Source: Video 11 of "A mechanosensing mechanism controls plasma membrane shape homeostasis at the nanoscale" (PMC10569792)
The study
The authors grow fibroblasts on a fibronectin-coated elastic PDMS membrane, stretch it equally in all directions by 5% using vacuum, let it go after 3 min (which compresses the cells), and film the plasma membrane throughout.

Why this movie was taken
It is one of a set testing inhibitors of actin regulators and myosin. The cell is a mouse embryonic fibroblast lacking its own IRSp53, with untagged IRSp53 put back (IRSp53-/-R), treated beforehand with 10 µM Wiskostatin, an N-WASP inhibitor. EGFP-membrane (grey) marks the plasma membrane. Live fluorescence, 60x water-dipping objective; images were collected every 3 s. Left: whole cell, scale bar 20 µm; right: magnified view of the red box. The printed label gives the phase ("Relaxed" at the start, "Release" at the end); the printed clock runs from 00:00 to 09:00 min. The frames do not name the drug; that comes from the caption.

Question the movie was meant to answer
With N-WASP inhibited, how does the plasma membrane look before, during and after stretch, and does it change over time after release?

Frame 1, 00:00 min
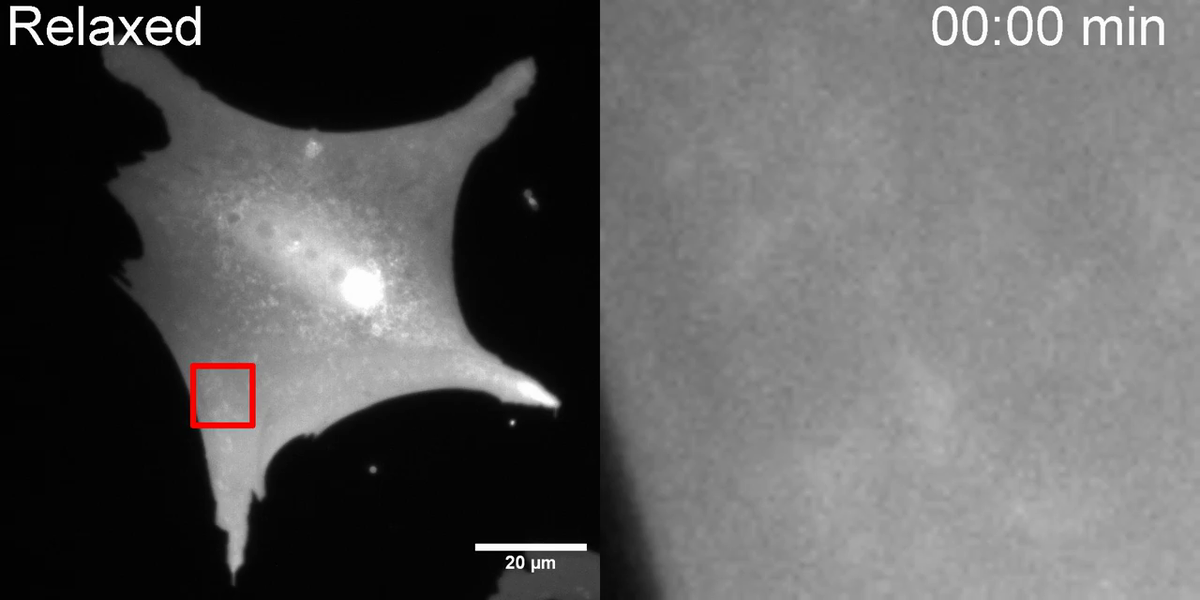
This fibroblast is spread on fibronectin and at rest, its plasma membrane a smooth sheet coupled to the actin cortex beneath it and anchored to the PDMS by adhesions. Its tapered corners, joined by inward-curving edges, suggest a cell pulling on a few strong peripheral anchors. EGFP-membrane is uneven on the large scale, more than twice as bright toward one tapered corner as on the opposite side, so membrane there is probably thicker or more ruffled. On the small scale the magnified region near the edge shows only faint, diffuse mottling, with no discrete bright spots that would indicate folds or buds. The bright perinuclear patch and surrounding puncta are probably marker in Golgi and endosomal membranes, plus greater cell thickness there.

Stretch demands more surface, which a cell can supply by flattening membrane reserves. Release then leaves excess membrane on a shrinking footprint. In earlier work on mouse fibroblasts, that excess was stored almost instantly and passively in dot-like reservoirs 0.5–1 µm wide on both cell surfaces, which the cell resorbed within about 2 min by an ATP- and actin-dependent process (PMC4490354). IRSp53, present here, binds curved membrane through its I-BAR domain and recruits actin regulators, including N-WASP, mostly through its SH3 domain (PMC6351565). N-WASP activates Arp2/3 to nucleate branched actin. With Wiskostatin inhibiting N-WASP, the experiment asks whether the membrane still deforms on release and whether it flattens again. This smooth state is the baseline for both.

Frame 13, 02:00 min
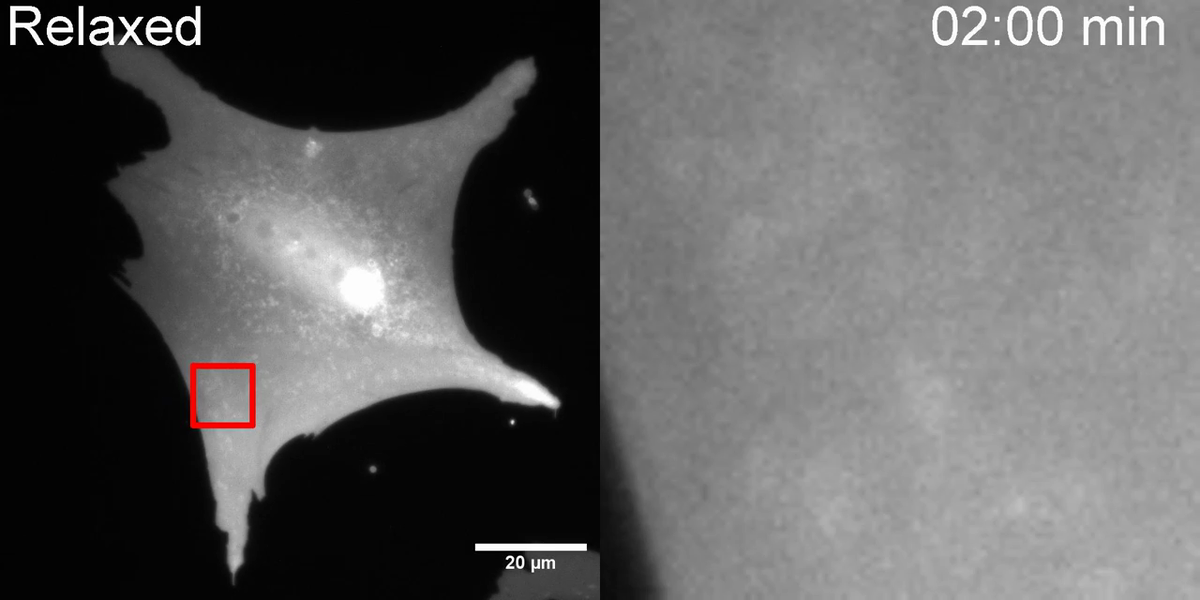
The resting cell holds its shape and membrane area steady: over two minutes its tapered corners and concave edges stay where they were, so contractile pull and adhesion to the substrate are probably in balance. The plasma membrane in the magnified lamella remains smooth, with EGFP-membrane still only faintly mottled. One weak small spot is clearest at about 1 min and dimmer by 2 min. A lone faint spot like this is most likely a vesicle near the surface or a small transient ruffle, though one spot cannot tell us which.

With N-WASP inhibited, then, this unstretched membrane does not spontaneously cover itself in folds or buds, and the cell does not visibly retract. That steadiness gives a usable baseline: a dense field of spots appearing at release could be attributed to the mechanical step rather than to ongoing drift. It does not yet test N-WASP's role, because the membrane has not been challenged.

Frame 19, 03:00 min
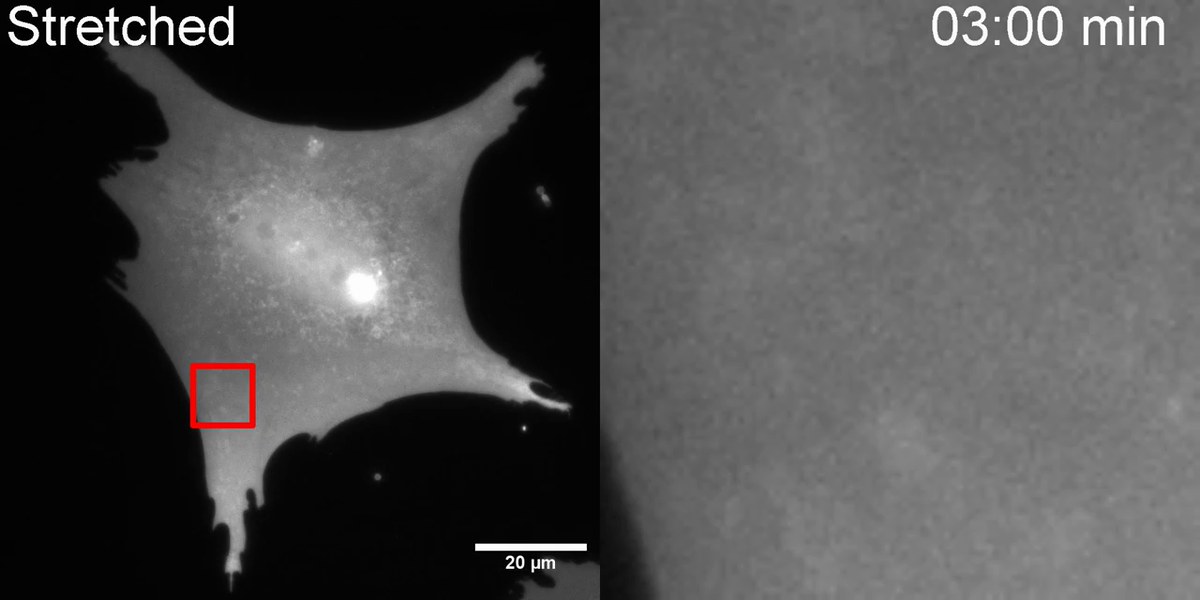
The stretched substrate now carries the cell outward through its adhesions, so the plasma membrane must cover a larger area. Particles on the PDMS move apart by 4.8%, about 10% in area, and the cell's corners move with them. The cell does not follow everywhere: its footprint is roughly 5% smaller than if every edge had moved with the substrate, because the concave edges bow slightly inward and the tips lose ground.

In the magnified lamella the membrane stays smooth and its mottling is weaker. EGFP-membrane dims there by nearly a quarter, more than 10% dilution could give, while the lamella on the opposite side of the cell brightens slightly. Flattening of small membrane reserves and thinning may therefore contribute, but a tilt or focus change probably adds to it.

Damage shows most at the anchored tips. The bright, tapered corner has opened into a gap bordered by thin strands, and deeper notches cut into the long tail and another corner. Probably the strongest adhesions held while the weaker-held edge between them pulled back or tore. The rest of the cell remains spread and intact.

With N-WASP inhibited, the cell can therefore still follow most of the stretch. Whether it can store and then resorb excess membrane remains untested until release.

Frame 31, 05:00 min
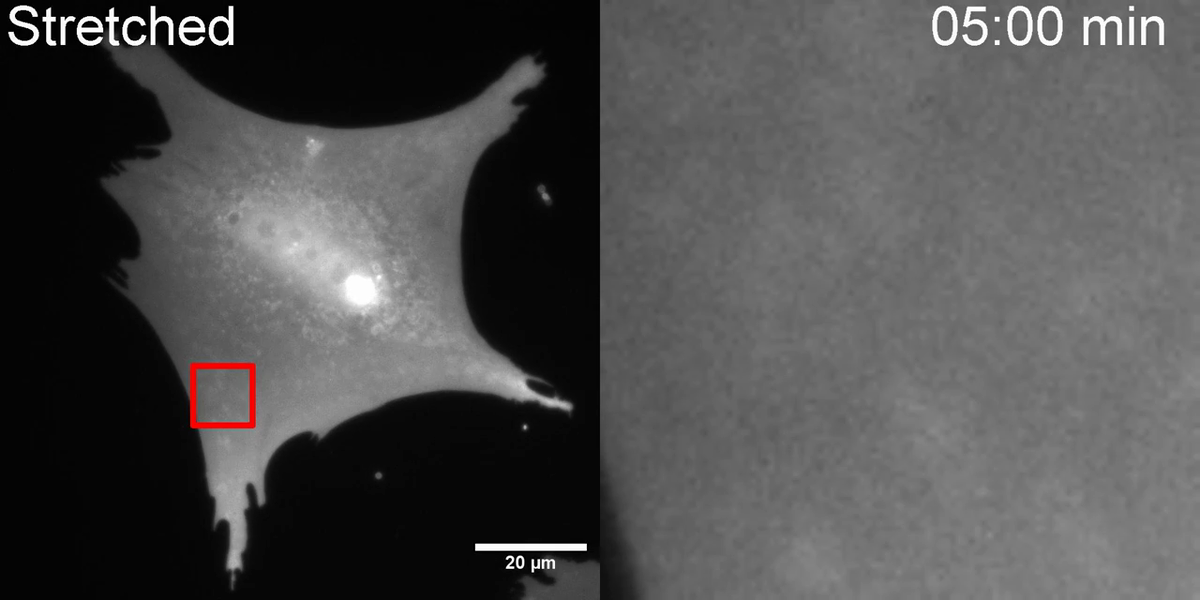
The fibroblast holds its stretched state without visibly adding or losing spread area: its corners and concave edges stay in place, so its adhesions are bearing the load. The notches in the tail and corners and the strand-bordered gap neither spread nor close appreciably. The damage at the tips therefore accompanied the stretch itself and did not start a progressive retraction. The perinuclear puncta shift modestly, which suggests that internal membrane traffic continues.

In the magnified lamella, the plasma membrane remains smooth and one faint spot fades, with no new folds or buds. EGFP-membrane dims little further, which makes steady bleaching a less likely main cause of the earlier drop.

Over these two minutes the cell could have fed membrane to the surface by exocytosis or adjusted its tension, as other stretched cells do, but this marker cannot show either. Any membrane gained would add to the excess at release.

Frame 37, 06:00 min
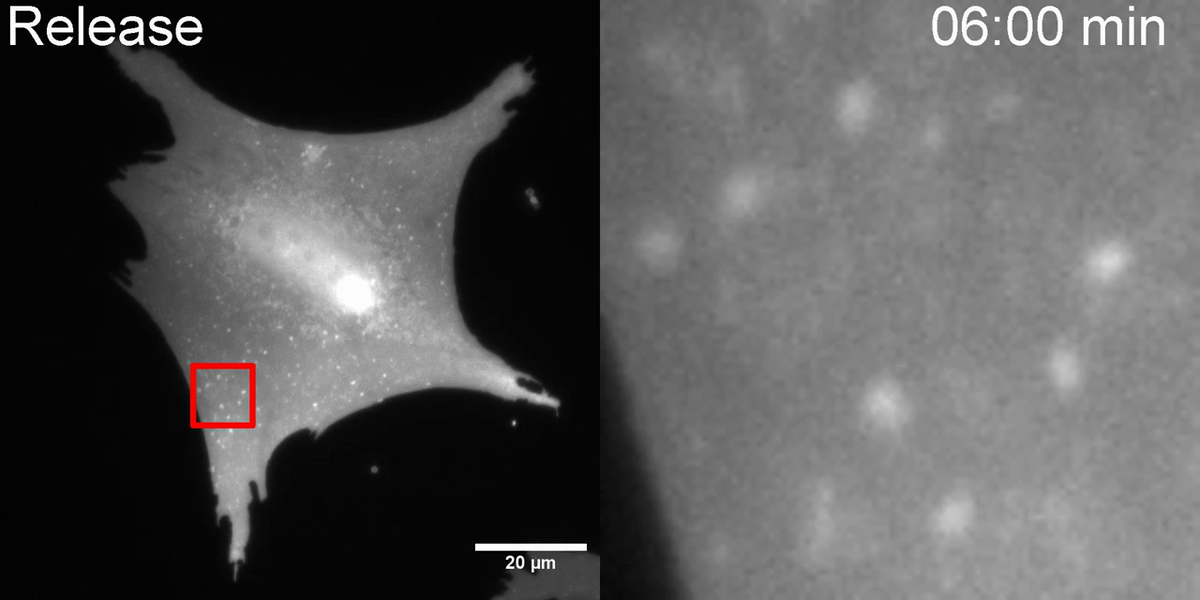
The fibroblast now has more plasma membrane than its recoiled footprint needs, and it packs the excess into small local deformations. The PDMS particles return to their resting spacing and draw the cell's corners inward with them, so the cell is compressed through its adhesions rather than detaching. Its footprint ends about 3% below the resting value, because the notches and the gap opened during stretch remain, which adds to the excess. Discrete EGFP-membrane spots now dot much of the lamella, at two to three times the resting density of bright puncta; the magnified region, free of them before, holds about seven bright ones a few micrometres apart, plus fainter ones. These are probably the dot-like membrane reservoirs described in other work (PMC4490354), where extra membrane per unit area brightens the signal. Vesicles are less likely to appear so widely at once, though a focus change, suggested by the blurred perinuclear region, may affect their visibility.

Formation therefore proceeds despite the Wiskostatin treatment, consistent with passive mechanical buckling that does not need N-WASP; in earlier work, reservoirs formed even in ATP-depleted cells (PMC4490354). The lamella near the tail also brightens again, so its earlier dimming was mostly reversible and not bleaching. Resorption is the remaining test.

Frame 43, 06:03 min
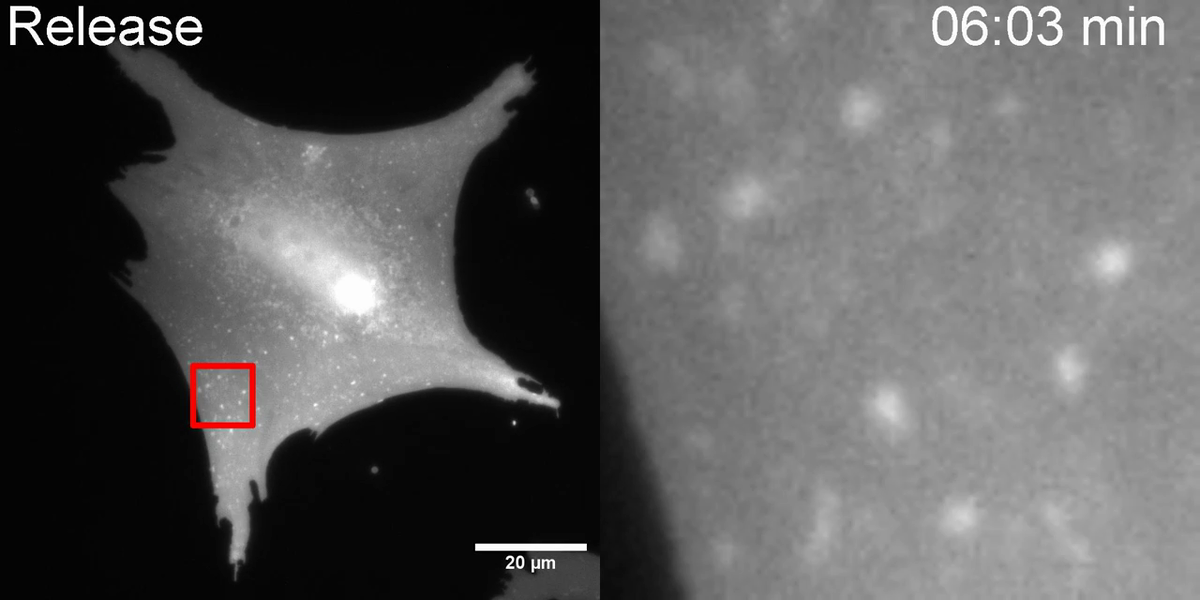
The compressed membrane keeps its newly stored excess: over these three seconds, every bright EGFP-membrane spot in the magnified lamella persists at similar brightness, with no clear loss or merging. The spots keep their spacing and move only slightly, nearly as a group, as residual settling of the substrate or stage would produce. Structures fixed in the membrane sheet fit this better than vesicles travelling independently, although three seconds is too short to exclude slow or docked vesicles. A few fainter, elongated patches look slightly clearer, but that change is within the range of focus flicker.

The cell outline is also unchanged, so the footprint has essentially finished shrinking. Buckling was therefore largely complete by the first release frame, as expected for a fast mechanical response. Any resorption needing actin assembly should be slower, so this interval says nothing yet about whether it can proceed with N-WASP inhibited.

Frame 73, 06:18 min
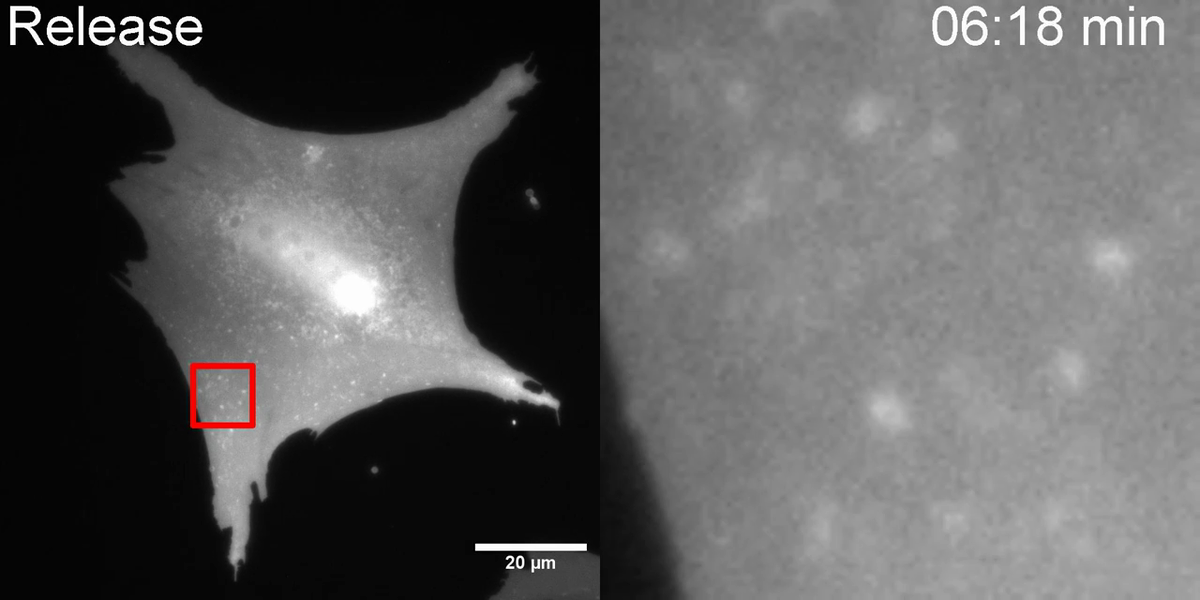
The cell has begun flattening its stored membrane: within 15 s the EGFP-membrane spots fade in place, and at different rates. In the magnified lamella, the bright spot nearest the tail falls to under half its release contrast, and one near the cell edge drops to about half as it spreads into a faint, irregular patch. The most persistent ones keep about 65–80% and remain distinct. Spots also lose contrast elsewhere in the lamella.

The cell starts to respread at the same time. At the torn corner a thin lamella advances from the cell body into the gap, shrinking it from about 5 to 3.6 µm², and the tail notches begin to fill. A fine process at that corner lengthens outward from about 1.8 to 2.9 µm while the tip behind it stays put, so it is probably a growing filopodium. These areas are small, well under 1% of the footprint, but they give some of the freed membrane somewhere to go, and they show that protrusion, probably actin-driven, works under Wiskostatin.

Fading without travel fits reservoirs shrinking back into the sheet better than vesicles moving away. The uneven rates argue against bleaching alone.

Resorption therefore appears to start despite Wiskostatin. Either N-WASP is not essential, with other actin regulators probably acting, or its inhibition is incomplete, or membrane tension and lipid flow flatten the smaller folds passively. Judging the rate needs an untreated control.

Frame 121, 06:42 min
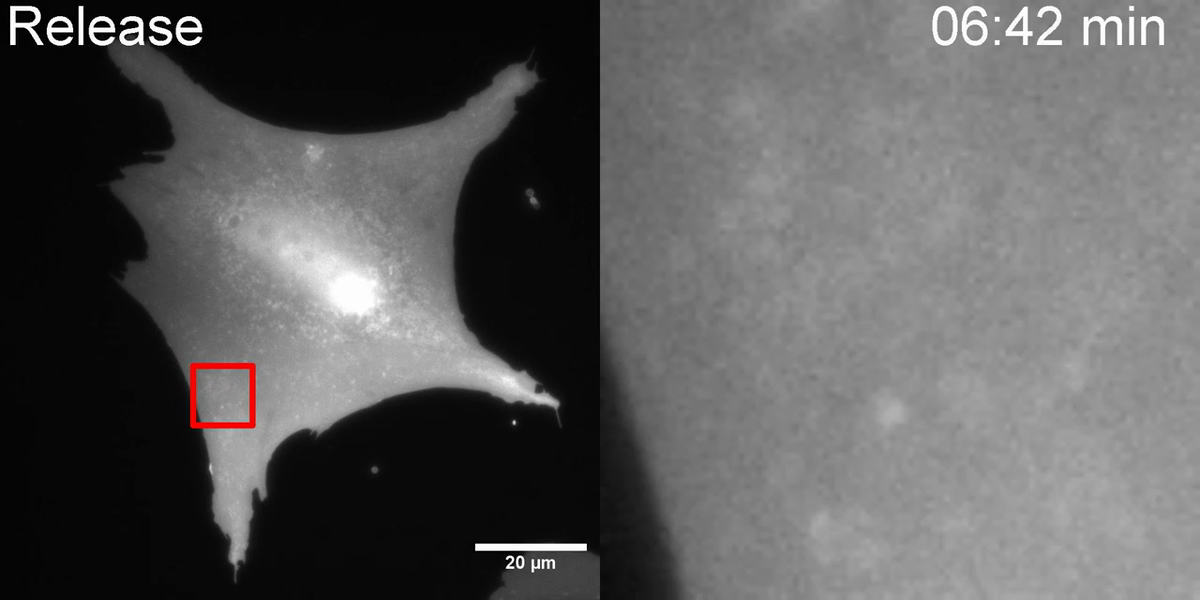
The cell has now flattened most of its stored membrane, about 40 s after release: across the lamella, the excess of bright spots over the resting level has almost gone. In the magnified region, EGFP-membrane spots fade where they formed. The bright one farthest from the cell edge broadens and is almost gone by 06:33. Its neighbour falls steadily to about a third of its starting contrast and is still faintly visible at 06:42. One compact spot clearly remains at about half strength, with weaker remnants near the tail and near the cell edge. Perinuclear puncta and cell edges stay equally sharp, so focus drift is an unlikely main cause. The staggered loss suggests that each reservoir flattens locally, perhaps according to its size or nearby cortex.

Respreading continues: the gap in the torn corner fills from the cell-body side until only about 0.7 µm² remains open, the tail notches narrow, and the footprint regains about a third to a half of what it had lost since rest. The fine process at the torn corner reaches about 3.3 µm and nearly stops, and another thin one extends from a corner on the far side of the cell. Such refilling and outgrowth probably use actin-driven protrusion, perhaps through WAVE–Arp2/3 or formins.

Resorption thus proceeds largely to completion here despite Wiskostatin, making a strict requirement for N-WASP less likely, provided the drug worked.

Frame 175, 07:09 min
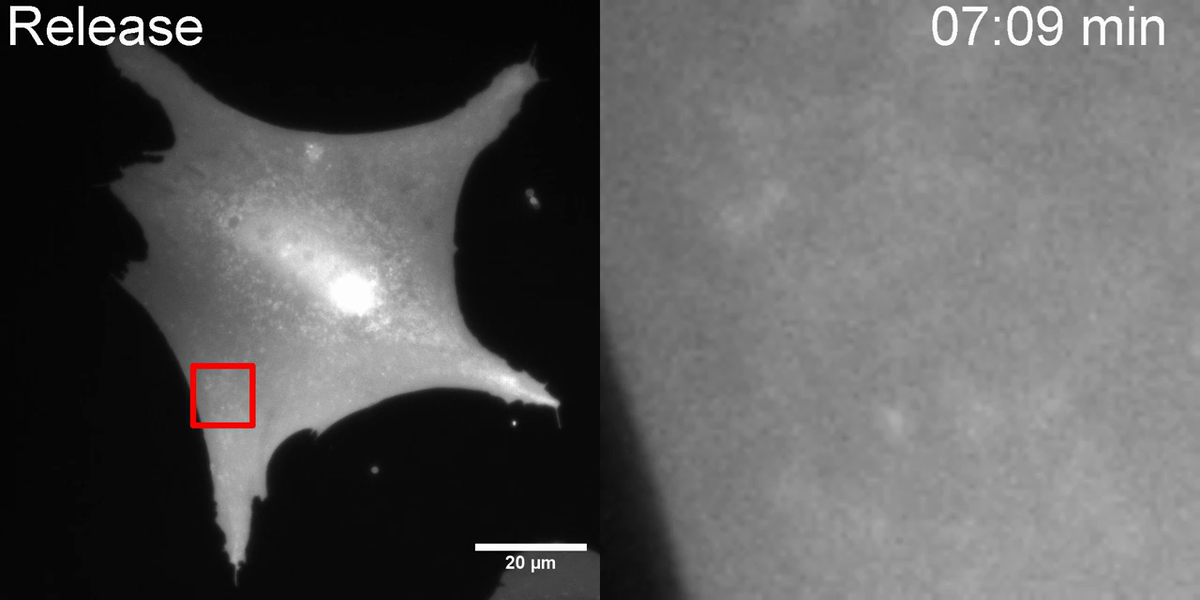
The cell is clearing the last of its stored membrane, now more slowly because little remains. In the magnified lamella, the weak elongated spot nearest the tail blends into the sheet by about 06:55–07:00, and the faint neighbour of the main survivor goes at about the same time. The compact survivor loses contrast gradually over the whole interval, creeping only about 0.2 µm, and is still clear at 07:09, over a minute after release. It may be a larger fold or one with less active cortex around it; a docked vesicle is also possible. Farther from the tail, one weak compact EGFP-membrane spot persists where a release spot near the cell edge had dimmed and spread, with a fainter patch beside it. It may be what is left of that reservoir, although its contrast is only a little above the resting mottling.

The cell also completes its tip repair: the gap in the torn corner closes by about 07:00 and the tail margin becomes smoother, while the long concave edges hold. From about 07:06 a new thin spike starts out of the refilled corner, probably a filopodium. Local protrusion, probably actin-driven, therefore still works under Wiskostatin, so actin assembly remains available to help resorption through N-WASP-independent regulators.

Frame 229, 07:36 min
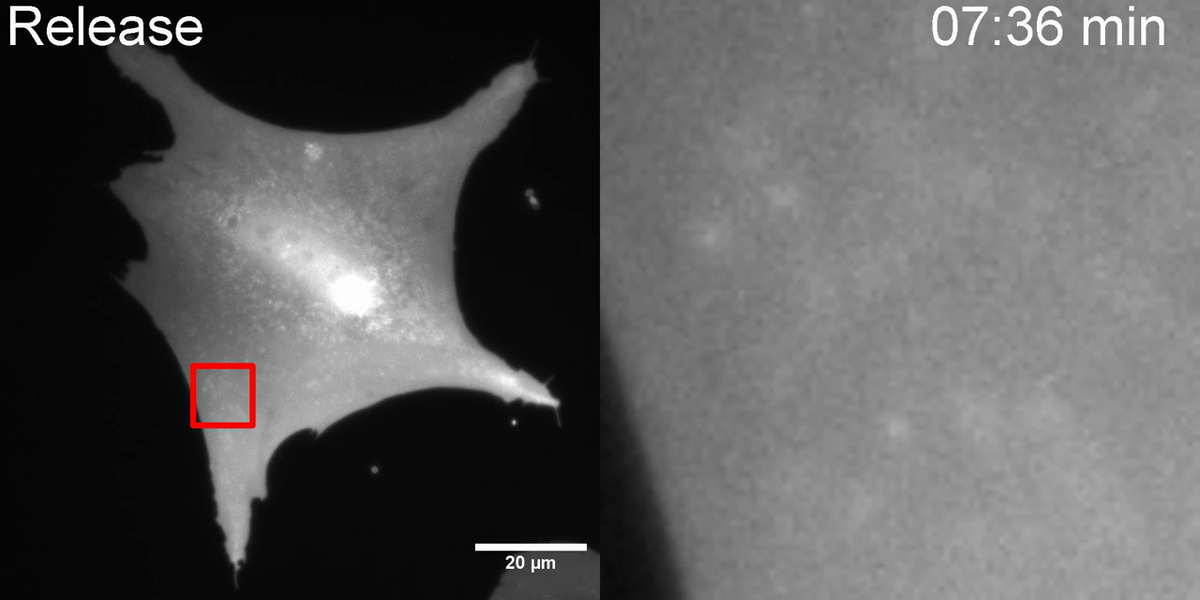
The cell has nearly finished flattening its release-induced membrane folds, and the few structures left at the surface change slowly. In the magnified lamella, the long-lived EGFP-membrane spot nearer the tail flickers but declines only slightly, holding about a third of its release contrast more than 90 s after release. A slow tail like this fits either a stubborn small fold or a docked vesicle.

Farther from the tail, the faint patch beside the other weak spot sharpens by about 07:18, giving two compact spots that persist. The one nearer the cell edge drifts roughly half a micrometre outward while its partner moves about 0.2 µm. Independent drift, with no new mechanical step, suggests vesicles near the membrane rather than renewed buckling, though small mobile ruffles are possible.

The cell's footprint is now steady, so respreading has stopped, but the spike at the refilled corner keeps growing outward to about 1–2 µm while the older process beside it holds its length. Probably filopodial actin, perhaps from formins or Ena/VASP, is still assembling under Wiskostatin. The lamella remains close to its smooth resting state, without widespread refolding.

